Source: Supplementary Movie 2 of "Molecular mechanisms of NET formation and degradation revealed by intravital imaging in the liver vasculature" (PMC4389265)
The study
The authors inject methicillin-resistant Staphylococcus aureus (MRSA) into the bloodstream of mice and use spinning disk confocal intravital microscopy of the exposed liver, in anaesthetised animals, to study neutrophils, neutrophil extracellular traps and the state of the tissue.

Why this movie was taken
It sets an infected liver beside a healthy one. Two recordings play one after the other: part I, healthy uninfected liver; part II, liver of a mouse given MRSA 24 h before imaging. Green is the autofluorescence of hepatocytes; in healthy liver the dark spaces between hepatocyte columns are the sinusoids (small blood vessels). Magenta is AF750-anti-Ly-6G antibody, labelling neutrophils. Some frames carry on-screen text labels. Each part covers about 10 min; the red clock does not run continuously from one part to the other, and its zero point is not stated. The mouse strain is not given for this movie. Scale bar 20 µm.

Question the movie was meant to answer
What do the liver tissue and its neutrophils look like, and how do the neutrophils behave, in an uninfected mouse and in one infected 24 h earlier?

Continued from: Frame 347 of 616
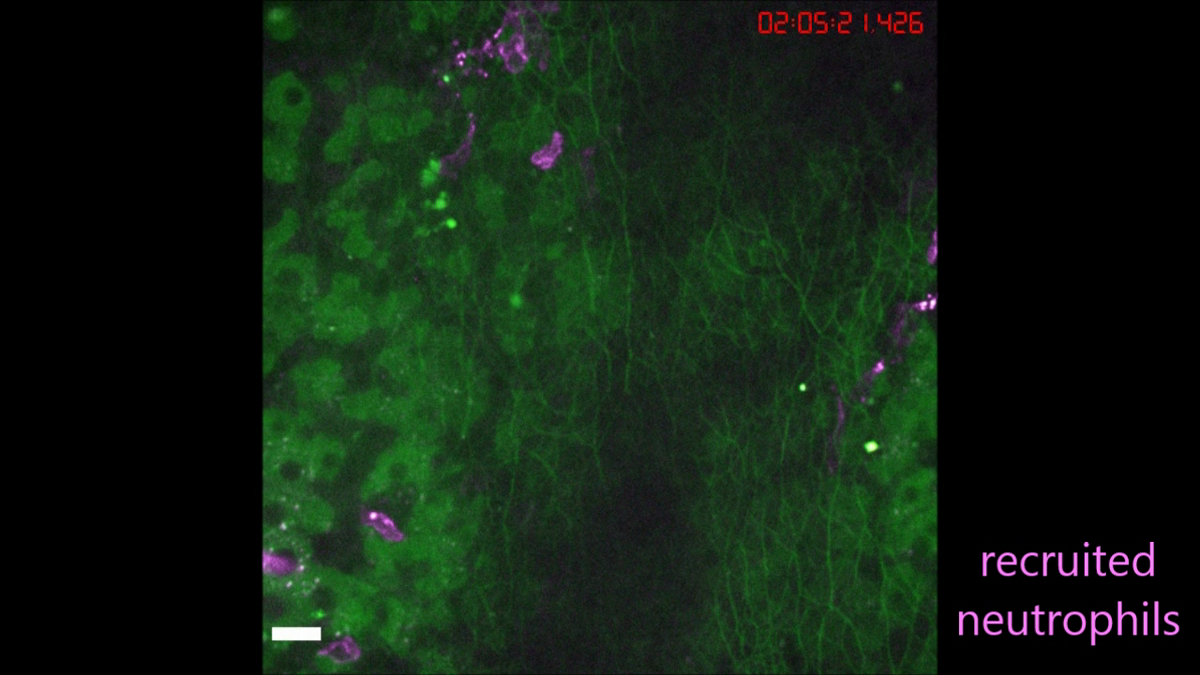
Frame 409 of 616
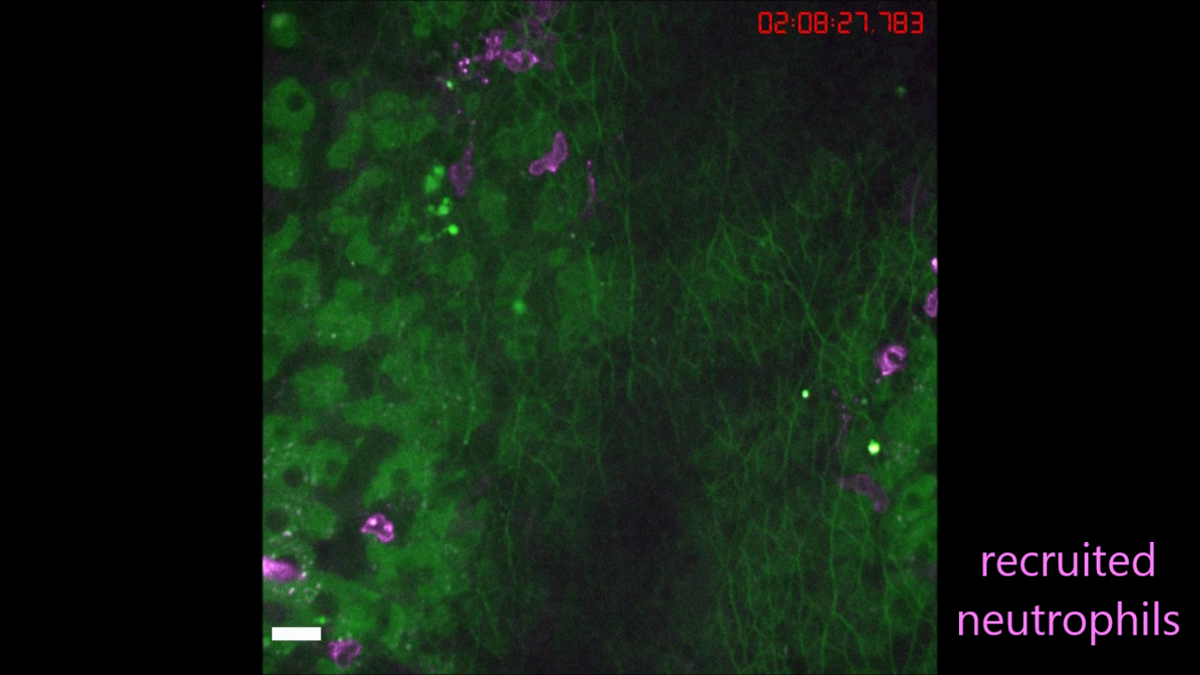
The recruited neutrophils are actively probing and crawling, faster than either clear cell in the uninfected liver. Along the border of the damaged-looking region, one stretched neutrophil pushes its front past surviving hepatocytes, then turns between them, advancing roughly 25 µm in 3.1 min, about 8 µm/min. Its body thickens around the turn while a thin, beaded Ly-6G-positive strand lingers behind, probably a retracting tail or shed membrane; it is not evidence of a NET. Behind it, a second neutrophil extends along the same path, then draws back into a rounded cell with a bright rim, leaving small fragments.

Across the field, other neutrophils bend, shorten and re-extend with little net travel, so motility varies from cell to cell. Actin-driven protrusion and myosin contraction at the rear probably power these changes; the guiding cue is unknown. The upper cluster persists. The hepatocyte borders and fibre network hold steady, so the dark region does not visibly expand, and whether it is necrosis or capsule stays unresolved.

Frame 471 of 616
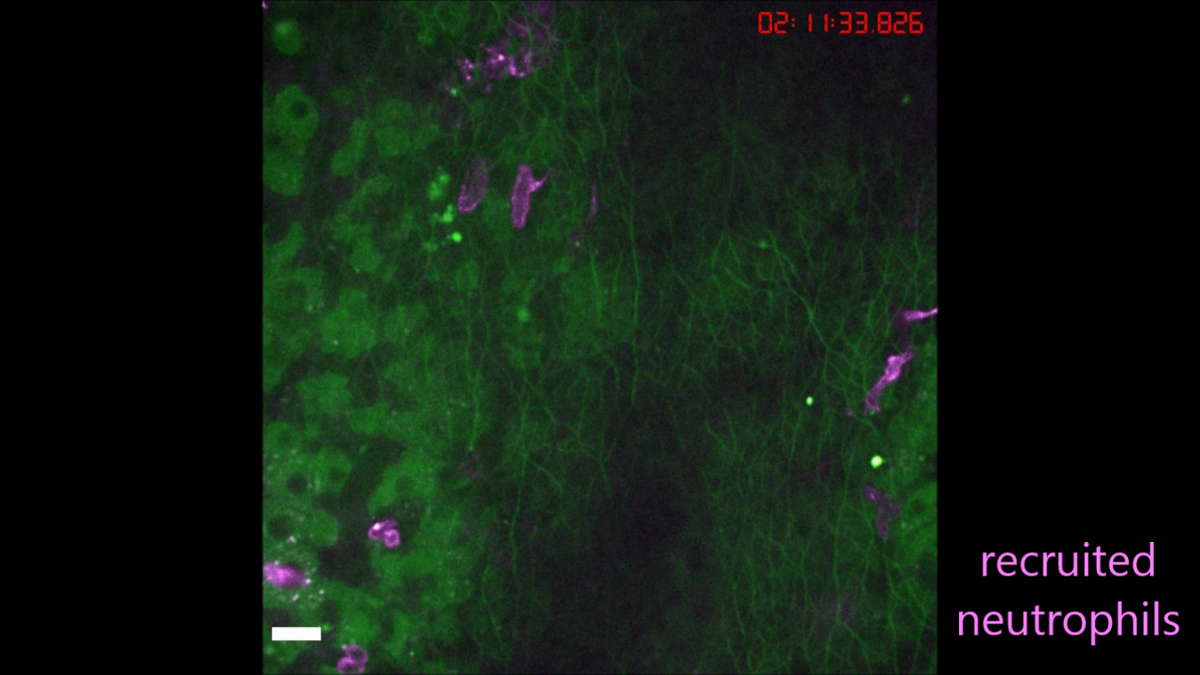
The recruited neutrophils keep alternating between compact and stretched shapes, showing that crawling here proceeds in steps. Left of the damaged-looking region, one creeps among the hepatocytes while fairly compact, then turns and elongates, keeping a short side projection. It covers roughly 15–20 µm in 3.1 min, about 5–6 µm/min, and probably repolarises its actin machinery as it turns.

On the opposite border, the neutrophil that had rounded up stays compact at first, then stretches to nearly 30 µm along the path its predecessor took. Its rounding was therefore a pause rather than death. A third cell stretches into view behind it, so shared vessel geometry or a common cue may guide them. The predecessor turns and dims with little net advance, and its trailing strand disappears, fitting a retracting tail, though it could have left the focal plane.

Other neutrophils mainly reshape in place. Surviving hepatocytes and the fibre network show no further loss, so this crawling causes no visible injury within minutes.

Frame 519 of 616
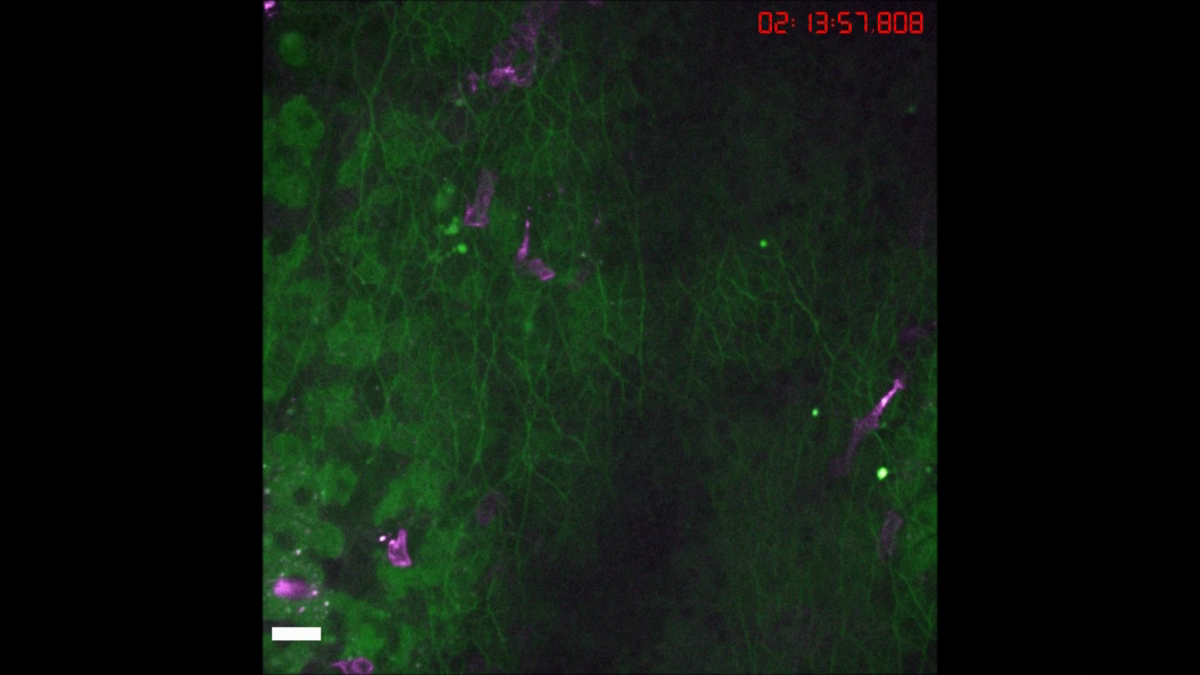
The neutrophils keep crawling, and the one on the border opposite the left-hand cells now polarises strongly. Corrected for slight tissue drift, its front advances about 28 µm in 2.4 min (about 12 µm/min) while its rear moves only about 10 µm, stretching the cell to nearly 50 µm. Ly-6G is brightest in the narrow rear, probably a uropod held back by adhesion, while the broad front fades as it thins or leaves focus. It follows its predecessor's path for most of the way, which suggests a shared channel or cue, and only begins to veer toward the fibre-rich area at the end.

Among the left-hand hepatocytes, another neutrophil's side projection breaks into a row of fixed beads. The cell swings its front one way and then the other, draws out a thin tail and travels about 18 µm, consistent with searching. Deeper among those hepatocytes, a third neutrophil slides off a bright labelled particle it had been covering; the particle stays fixed in the tissue.

Fibres now cross surviving hepatocytes more densely while the hepatocyte outlines soften, suggesting a section closer to the surface and favouring capsule as their source.

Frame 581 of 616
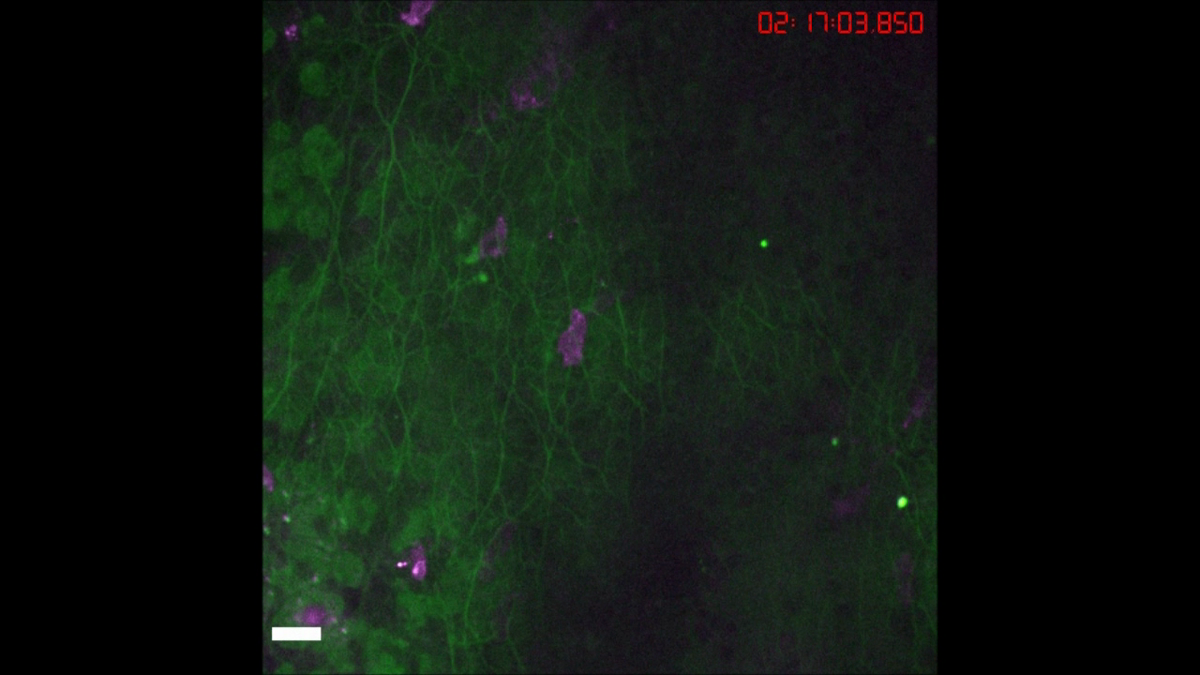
The neutrophils now spend more of their effort pausing and rounding up than advancing. Among the left-hand hepatocytes, the searching cell turns and parts from its thin tail, which breaks into beads and leaves a labelled fragment behind. It travels roughly 20 µm relative to the tissue, mostly in the first two minutes, then nearly stops as its body broadens. That fits rear release by actomyosin contraction, then weaker polarity. Another, beside two bright fixed particles, pulls in its extended foot and becomes compact without clear fragmentation.

On the opposite border, the stretched neutrophil's front advances about 7 µm into the fibre-rich area, diverging about 12 µm from its predecessor's path, then stops and spreads. The labelled strand behind it thins, becomes beaded and separates from the cell. The rear probably stayed adherent and left a membrane tether, although part of the remaining label could belong to a following cell or be out of focus.

The tissue drifts about 15 µm, so cells appearing at the field's edges are not evidence of new recruitment. The upper cluster stays with the tissue. Dimmer hepatocytes and fibres across the dark region suggest a changed focal level, not fresh injury.

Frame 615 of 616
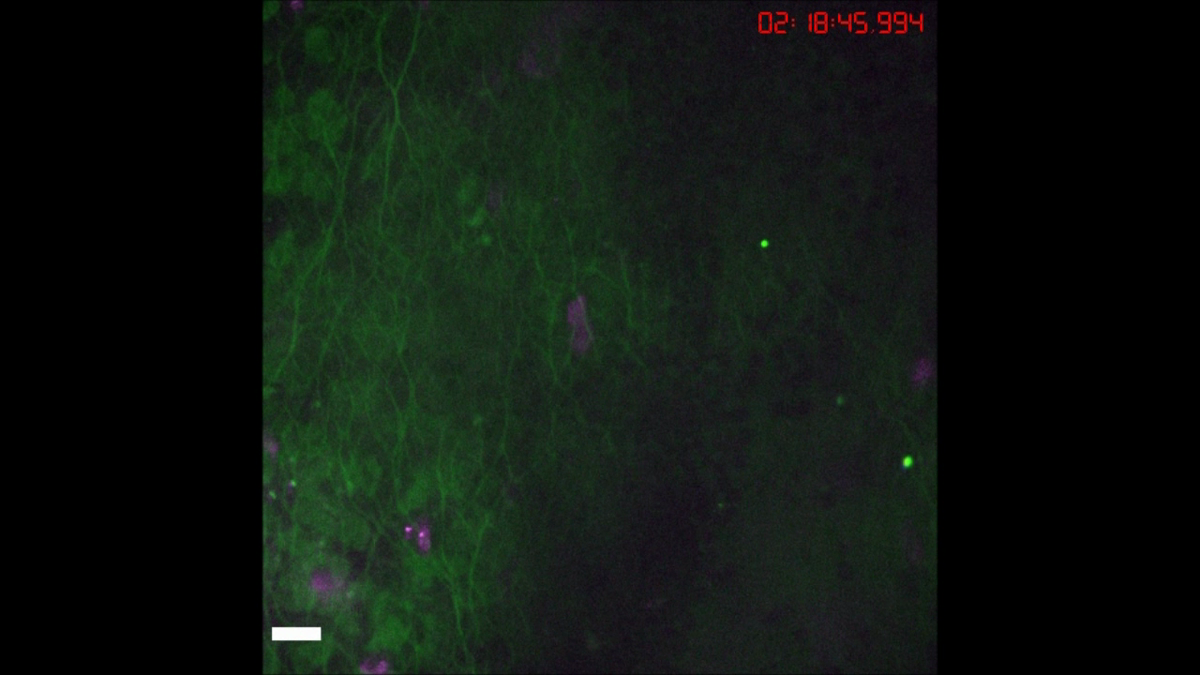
The recruited neutrophils remain motile but slow to the end. The searching cell among the left-hand hepatocytes starts up again after its near-stop: it puts out a lobe, then narrows and creeps about 8–9 µm along the hepatocyte border in 1.7 min, roughly 5 µm/min. The tissue drifts the opposite way, hiding much of this advance. Its rounding was therefore another pause, probably while it repolarised. The neutrophil beside the two fixed particles stays compact, shifting only a few micrometres.

The upper cluster, fibres and hepatocytes blur, sharpen and dim again together, so this is focus movement, not lysis or cell loss. The neutrophil at the lower edge was carried back into view by the drift.

Overall, this infected field holds more neutrophils than the uninfected one. Several crawl at 5–12 µm/min, whereas the uninfected field's two clear labelled cells either kept one site or advanced at about 2 µm/min. That fits continuing recruitment or retention and activation at 24 h. The poorly fluorescent area may be injured, but focus and capsule leave this unproven, and NETs are not labelled.

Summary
Uninfected liver keeps few neutrophils in its sinusoids, still or slow, whereas this infected field holds many that crawl faster. In the uninfected recording (about 10 min, clock from 23:24:56), evenly autofluorescent hepatocytes form continuous plates along open sinusoids. One clear, round Ly-6G-positive neutrophil stays at one bend, creeping well under 1 µm/min, so adhesion or a snug fit probably holds it. A fainter curved cell, probably a neutrophil, advances its front about 21 µm along a sinusoid at a steady 2 µm/min while its rear lags.

The infected recording, 24 h after MRSA, runs from about 02:05:20 to 02:18:46. A wide, poorly autofluorescent, fibre-crossed region separates the surviving hepatocytes, and neutrophils lie along its borders and among those cells. They alternate between stretching, turning and rounding up, probably through actin-driven protrusion and myosin-driven rear contraction. Early advances reach about 8 µm/min; soon after 02:11:34 one front moves at about 12 µm/min while its rear lags. Later several cells pause, and one then resumes at about 5 µm/min. Changing focus and drift late on prevent firm conclusions about tissue change.

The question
The movie answers the behaviour part fairly clearly and the tissue part only partly. In the uninfected field (frames 121–226), hepatocyte plates and sinusoids are intact; the one bright, round neutrophil is nearly immobile and the curved cell crawls slowly, so "stationary" fits the first but not the second. In the infected field (frames 347–615), neutrophils are more numerous, irregular or elongated, and many crawl or probe (best in 347–519), though some mainly reshape in place. The difference is thus one of number, speed and shape change rather than of moving against not moving. Hepatocyte autofluorescence is patchy and lost across a broad region, which fits injury, but the fibres also cross intact hepatocytes, so capsule or a different depth could contribute. One field per condition cannot show how typical this is. Arrival from blood was not seen, and neither NETs nor bacteria are labelled.

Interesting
First, neutrophils on the same border follow one path for much of its length, then one veers into the fibre-rich area (347–581). This could mean a shared vessel gave way to extravascular or subcapsular crawling. I am moderately sure of the paths, but unsure of the compartment. Labelling endothelium, adding second-harmonic imaging of collagen and taking z-stacks would test it.

Second, crawling neutrophils leave thin, beaded Ly-6G-positive strands, some of which fade while fragments stay fixed in the tissue (347–409 and 471–581). These could be retraction tethers or shed membrane; I am fairly sure of the strands, less of their nature. A membrane dye combined with DNA, histone and elastase labels would separate tethers from NETs, and integrin or CD44 blockade would test adhesion.

Third, a punctate Ly-6G-positive cluster persists at the region's upper edge (347 onward, clear at 471). It could be neutrophil debris inside macrophages or a swarm around bacteria; I am unsure. F4/80, a death dye and fluorescent MRSA would distinguish these.

